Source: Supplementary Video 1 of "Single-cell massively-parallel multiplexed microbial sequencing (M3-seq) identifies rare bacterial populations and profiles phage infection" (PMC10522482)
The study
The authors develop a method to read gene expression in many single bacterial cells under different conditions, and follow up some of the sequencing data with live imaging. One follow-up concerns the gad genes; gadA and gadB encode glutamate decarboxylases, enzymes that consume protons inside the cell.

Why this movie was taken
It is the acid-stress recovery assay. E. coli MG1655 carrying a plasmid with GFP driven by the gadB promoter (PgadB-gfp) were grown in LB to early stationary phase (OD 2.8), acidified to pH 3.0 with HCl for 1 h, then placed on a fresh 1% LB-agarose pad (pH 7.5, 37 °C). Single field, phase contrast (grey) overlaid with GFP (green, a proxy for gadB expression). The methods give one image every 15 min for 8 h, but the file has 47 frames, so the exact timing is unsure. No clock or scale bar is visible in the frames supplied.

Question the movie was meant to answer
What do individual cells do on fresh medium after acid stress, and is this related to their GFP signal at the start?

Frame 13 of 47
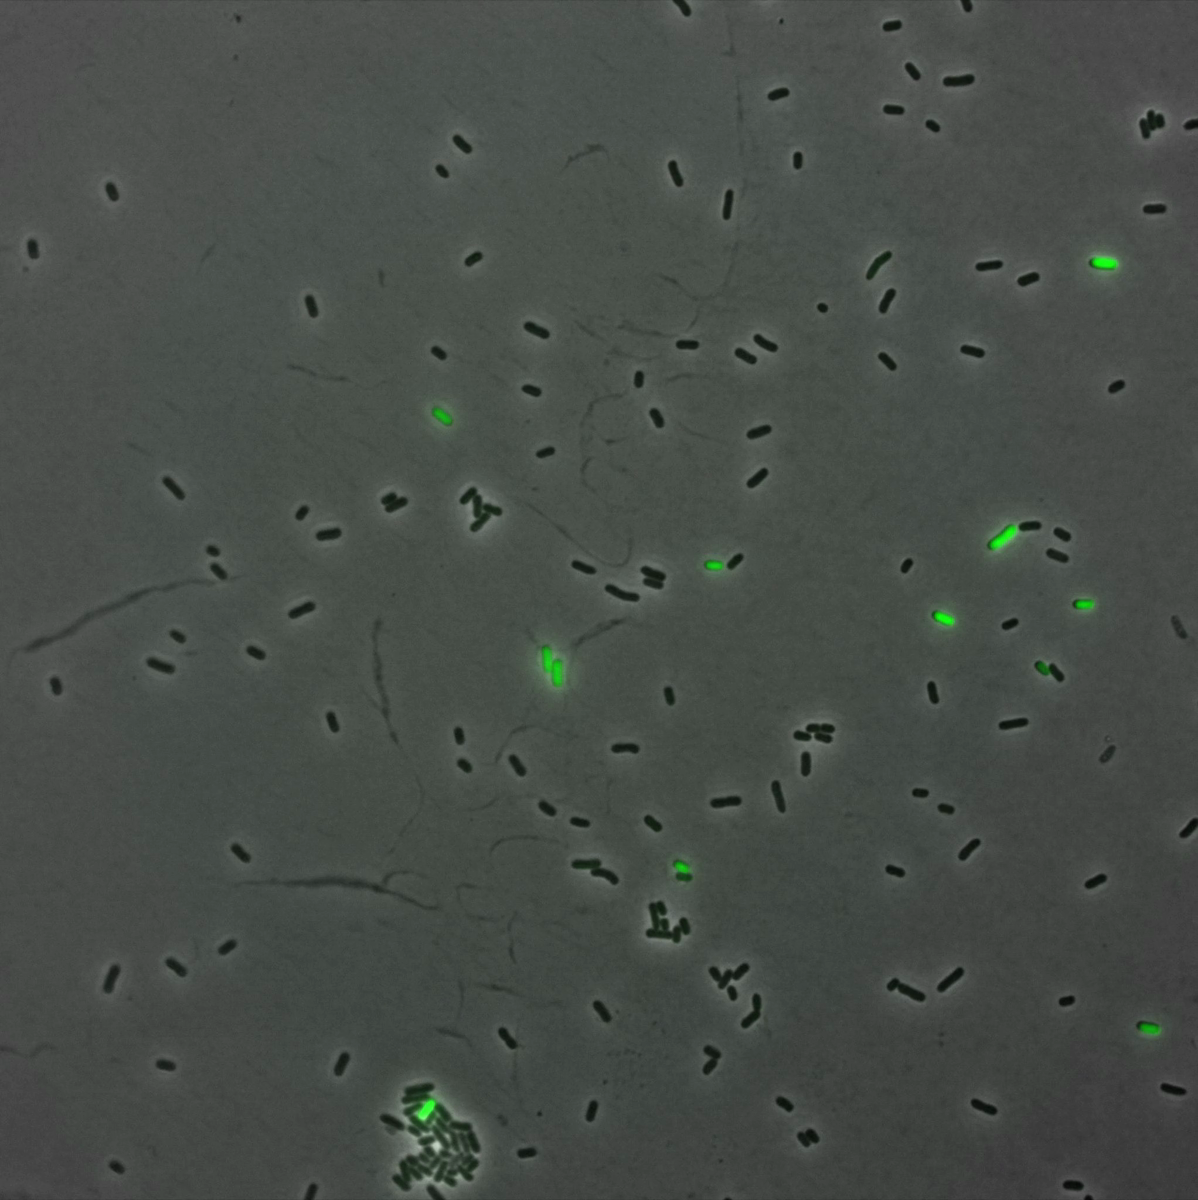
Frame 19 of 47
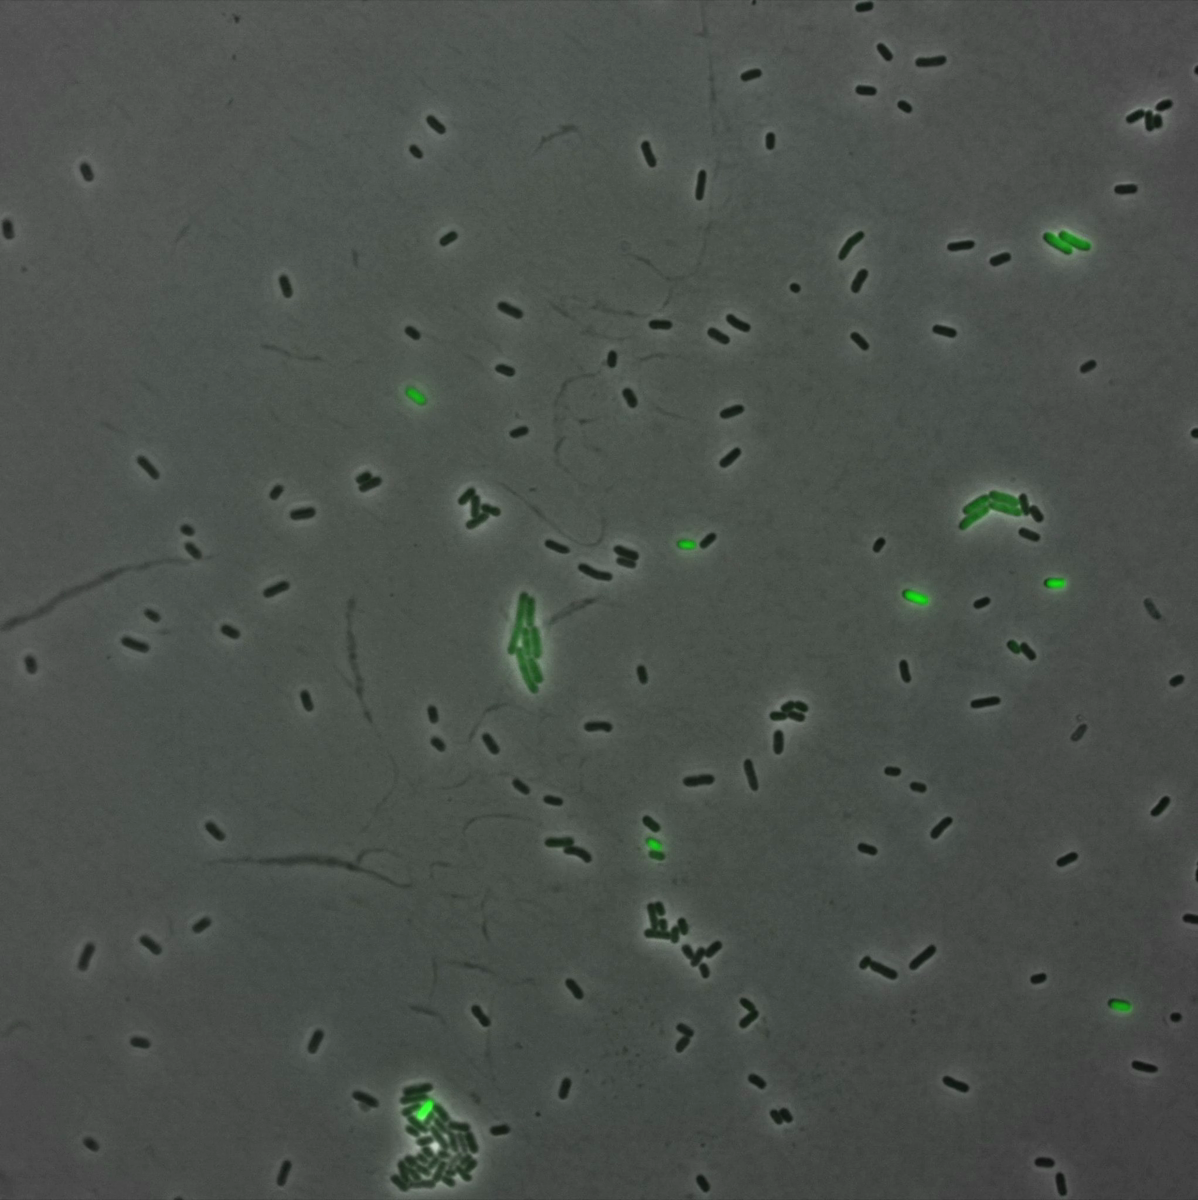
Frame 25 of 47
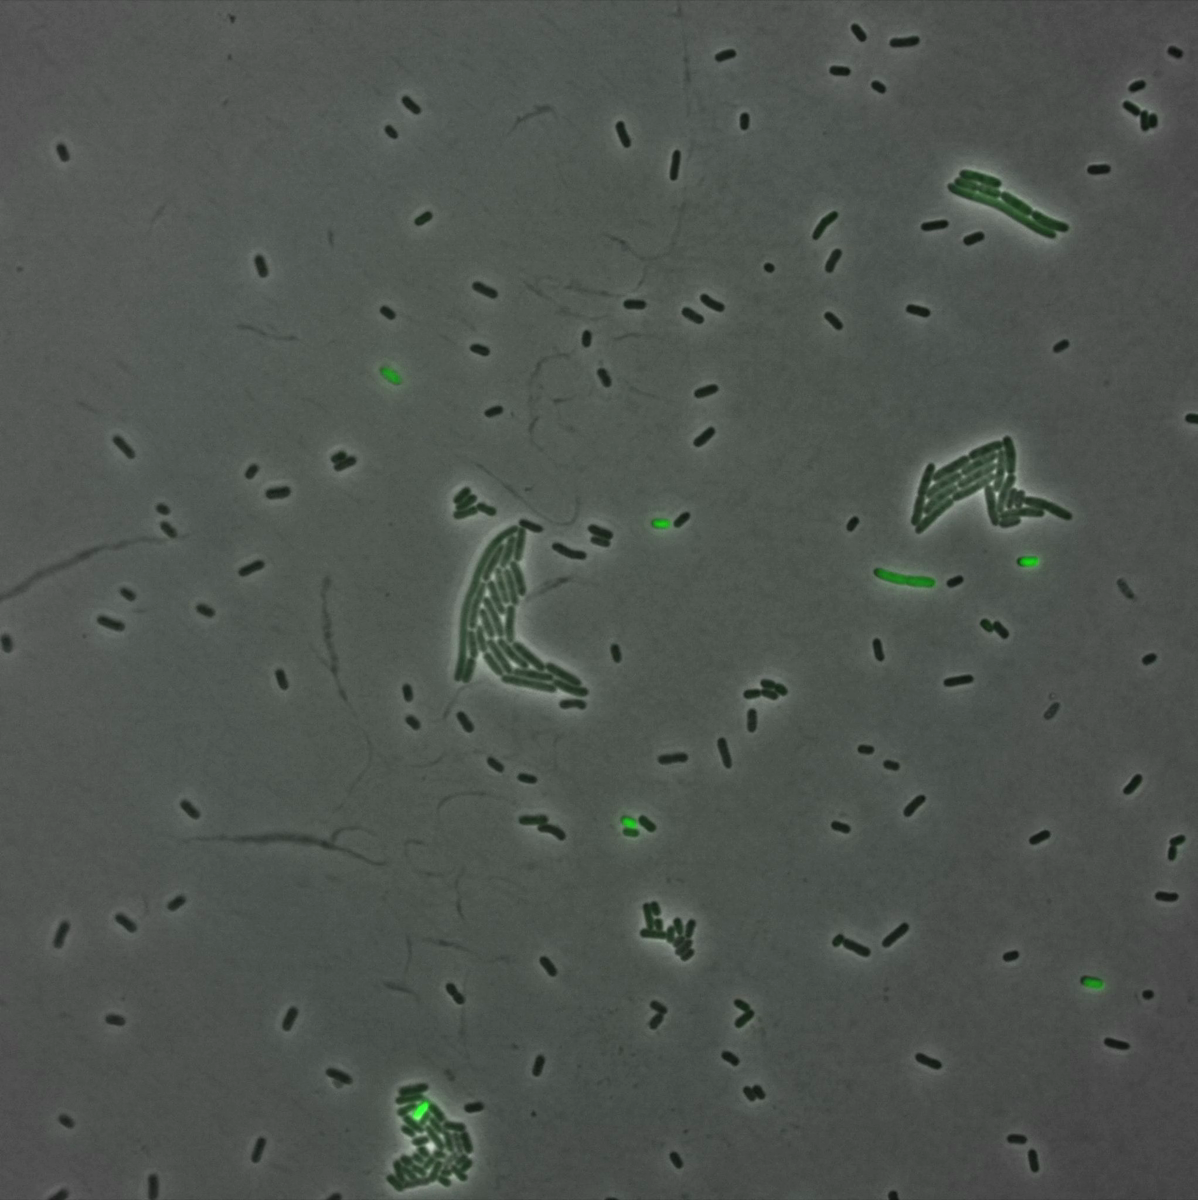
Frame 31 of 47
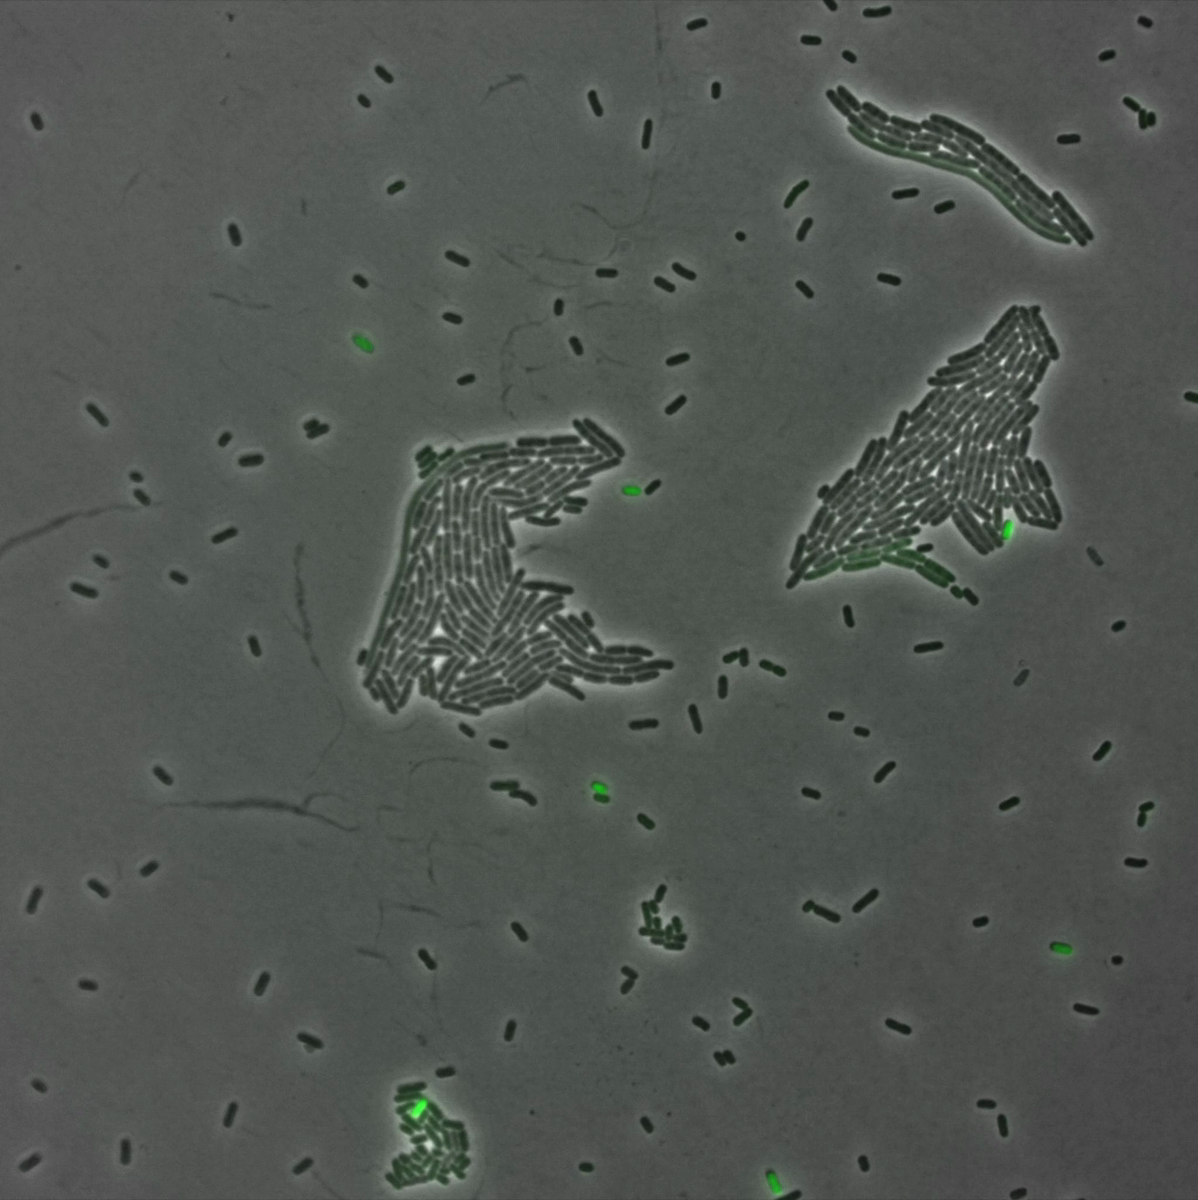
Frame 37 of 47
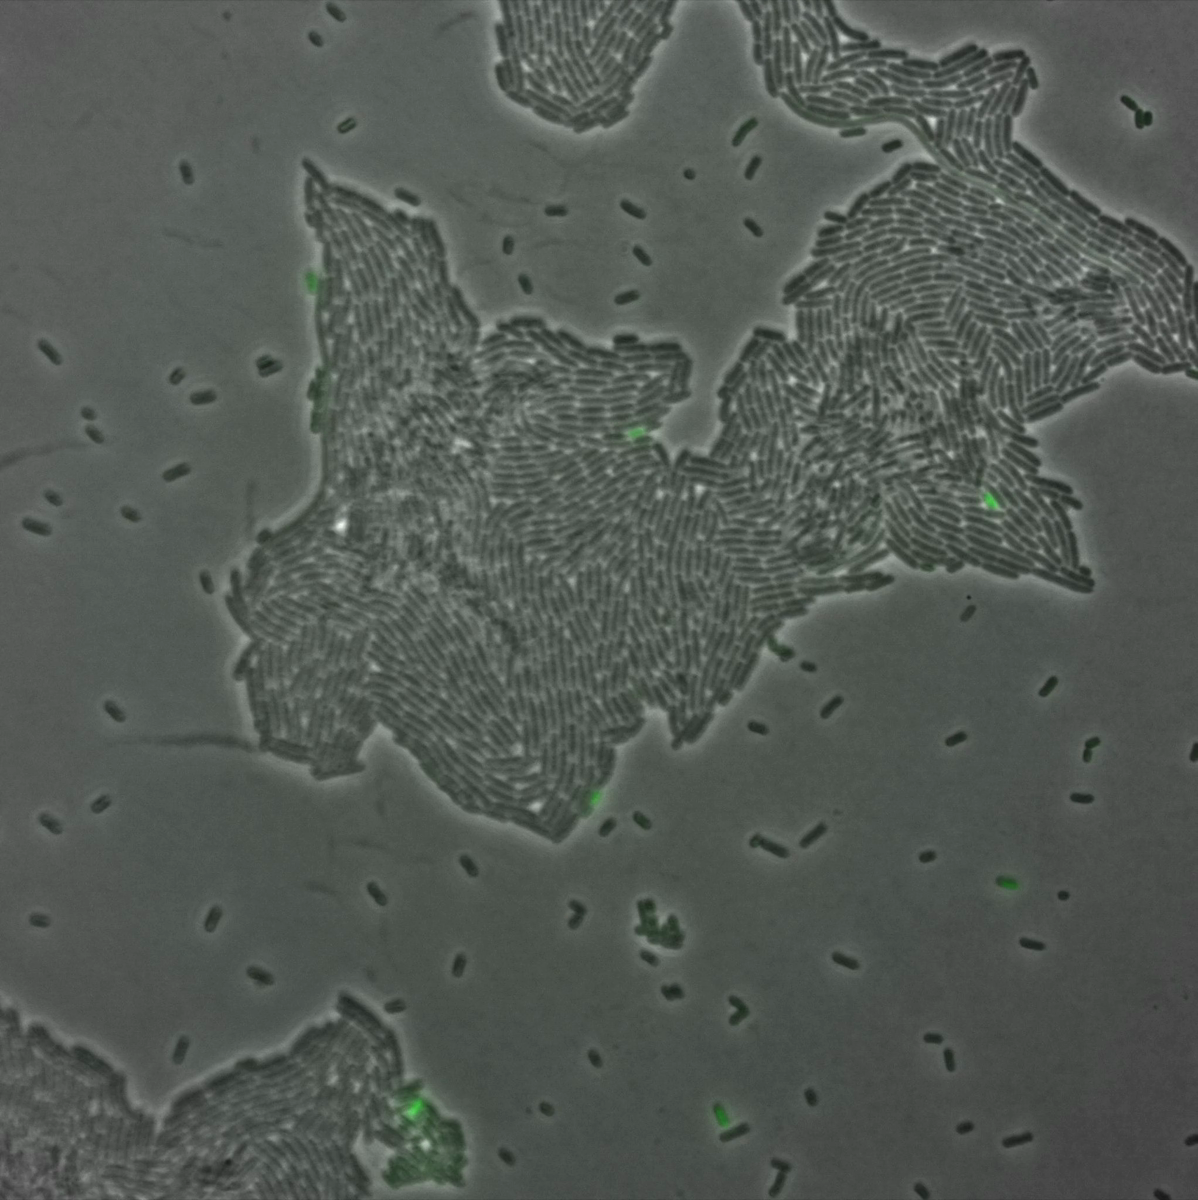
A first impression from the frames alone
Sisters from one acid-stressed founder split into a dividing line and one undivided filament. Frames: in the upper-right lineage, one first-generation sister lengthens to roughly eight or nine cell lengths with no visible septum by frame 31, while its sister divides repeatedly beside it. The central lineage also carries one filament. Both keep more GFP and lengthen more slowly than relatives. Established: acid damages DNA, and SOS can block division. Inference: damage or protein aggregates may be inherited unequally, so one descendant keeps the burden and the other is freed. Unequal repair of a damaged chromosome copy would look the same.

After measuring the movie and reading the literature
Acid survivor's daughters: one divides, one becomes filament
In two of four families of E. coli that regrew after an acid shock, one early descendant kept lengthening without dividing while its sister divided, and its extra green is explained by old protein being diluted more slowly.

The cause cannot be tested here: no nucleoid, replication, SOS or aggregate marker exists, and no unacidified recovery movie was supplied. What can be checked is the split itself, and it is real in two of four lineages followed from their founder.

In the upper-right lineage the founder septates at frame 17. One daughter becomes two cells by frame 21, four by 24 and about eight by 27. The other shows no septum in frames 18 to 34 and grows from 34 to 293 pixels by frame 32, some eight cell lengths. The central lineage has a second filament, a granddaughter of its founder, undivided to at least frame 26 at 194 pixels; its frame-28 trace is doubtful. Two right-hand founders gave none over the frames checked. Published panels imply about ten minutes per frame.

Both filaments lose relative elongation rate as they lengthen, from about 0.20 per frame to 0.12-0.13, beyond tracing error. The upper-right filament began at its sister's rate, but the central one was slower than its kin from the start, so normal early growth holds in only one of two. Growth is below exponential, yet not linear: an exponential fits the upper-right cell better than a line, and the central fits tie. The dividing clade's apparent acceleration may reflect gaps counted as area, since cell counts give a steady 30-minute doubling.

The "retained" GFP needs no special explanation. Concentration times length stays within about 20% while length rises several-fold, and the filaments start no brighter than relatives. Bleaching was not separately measured.

Falling relative growth in an undivided cell resembles replication-blocked cells; FtsZ-depleted cells that keep replicating grow like wild type. Acid can damage DNA. I put a defective chromosome copy in one descendant first, at about 40%. A SulA block and unequal aggregates keep about 20% each, and an acid-independent filament about 17%. Pole age cannot decide for first-generation sisters, since each keeps one founder pole.

The paper does not report this in the text read, Fig. 2, Extended Data Fig. 6 or the supplementary legends. It counts one division as survival, and its 270-minute panel marks the colony only as coming from a dividing cell. Filaments during growth-permissive acid, acid-enhanced polar asymmetry, one-sided damage in a model and filamenting antibiotic survivors are known. What remains new is a description of two sister-specific filaments after extreme acid. A nucleoid stain with an SOS reporter and an unacidified pad would decide.

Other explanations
1. SOS/SulA division block with replication continuing (about 20%). For: acid damages DNA. Against: falling relative rate in 2 of 2 filaments, unlike FtsZ-depleted cells. Untested without a reporter.
2. Unequal protein aggregates or old-pole damage (about 20%). For: unequal partitioning is modelled for stationary-phase damage, acid raises polar asymmetry, and the central filament was slower than kin from the start and kept a founder pole. Against: the upper-right filament began at its sister's rate; no inclusion noticed; both first-generation sisters keep one founder pole, so pole age cannot be tested.
3. Ordinary filament on stationary-phase exit, or from plasmid or imaging light, unrelated to acid (about 17%). For: nothing here excludes it, as no control exists. Against: 2 of 4 looks high for wild type, but the sample is tiny and this is inference.
4. Unseen septa or tracking error (about 3% for the upper-right cell; higher for the central cell after f26). Against: neighbouring septa are sharp and the axis shows no gap in f22-30.
5. Extra GFP inherited or made by the filament: not supported, since it starts no brighter and total GFP does not rise.

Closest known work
Nearest: PMC11666246 (opened in part): replication-blocked E. coli filaments grow sub-exponentially. Same: undivided cell with falling relative rate. Differs: engineered block, no acid, no sister split.
PMC12607569 (opened in part): MG1655 at pH 4.1-4.4 elongates up to 10-fold without division, then recovers. Differs: during acid, population-wide.
PMC4694651 (opened in part): acid raises old/new-pole division asymmetry. Differs: mild acid; no filaments in the passages read.
PMC8858994 (opened in part): stationary-phase damage, model gives it all to one daughter. Differs: lag, not filaments.
PMC6414640 (opened in part): ofloxacin persisters filament and induce SOS on recovery. Differs: antibiotic; the survivor itself filaments.
PMC2588596 (opened in part): acid damages DNA; bulk, no lineages.
PMC6532838, PMC11578582 (abstracts only): asymmetric damage between sisters.
LEFT AS NEW: only the description of sister-specific filaments after a lethal-range acid shock, in 2 lineages; not found in my searches.

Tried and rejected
Unconstrained tracing jumped to neighbours and was replaced. A GFP/phase registration check gave no value, and the attempted bleaching control landed on wrong objects, so bleaching is not separately measured. Sister GFP area x concentration rises about 1.5-fold by f32, from background or new synthesis, so ratios are approximate. The central colony mask is unreliable from f26 (merging with inert cells). Transverse profiles showed no width difference worth claiming. Equal early growth of both filaments was tested and holds in only 1 of 2. GFP display saturates up to about f13, not at f16-24.

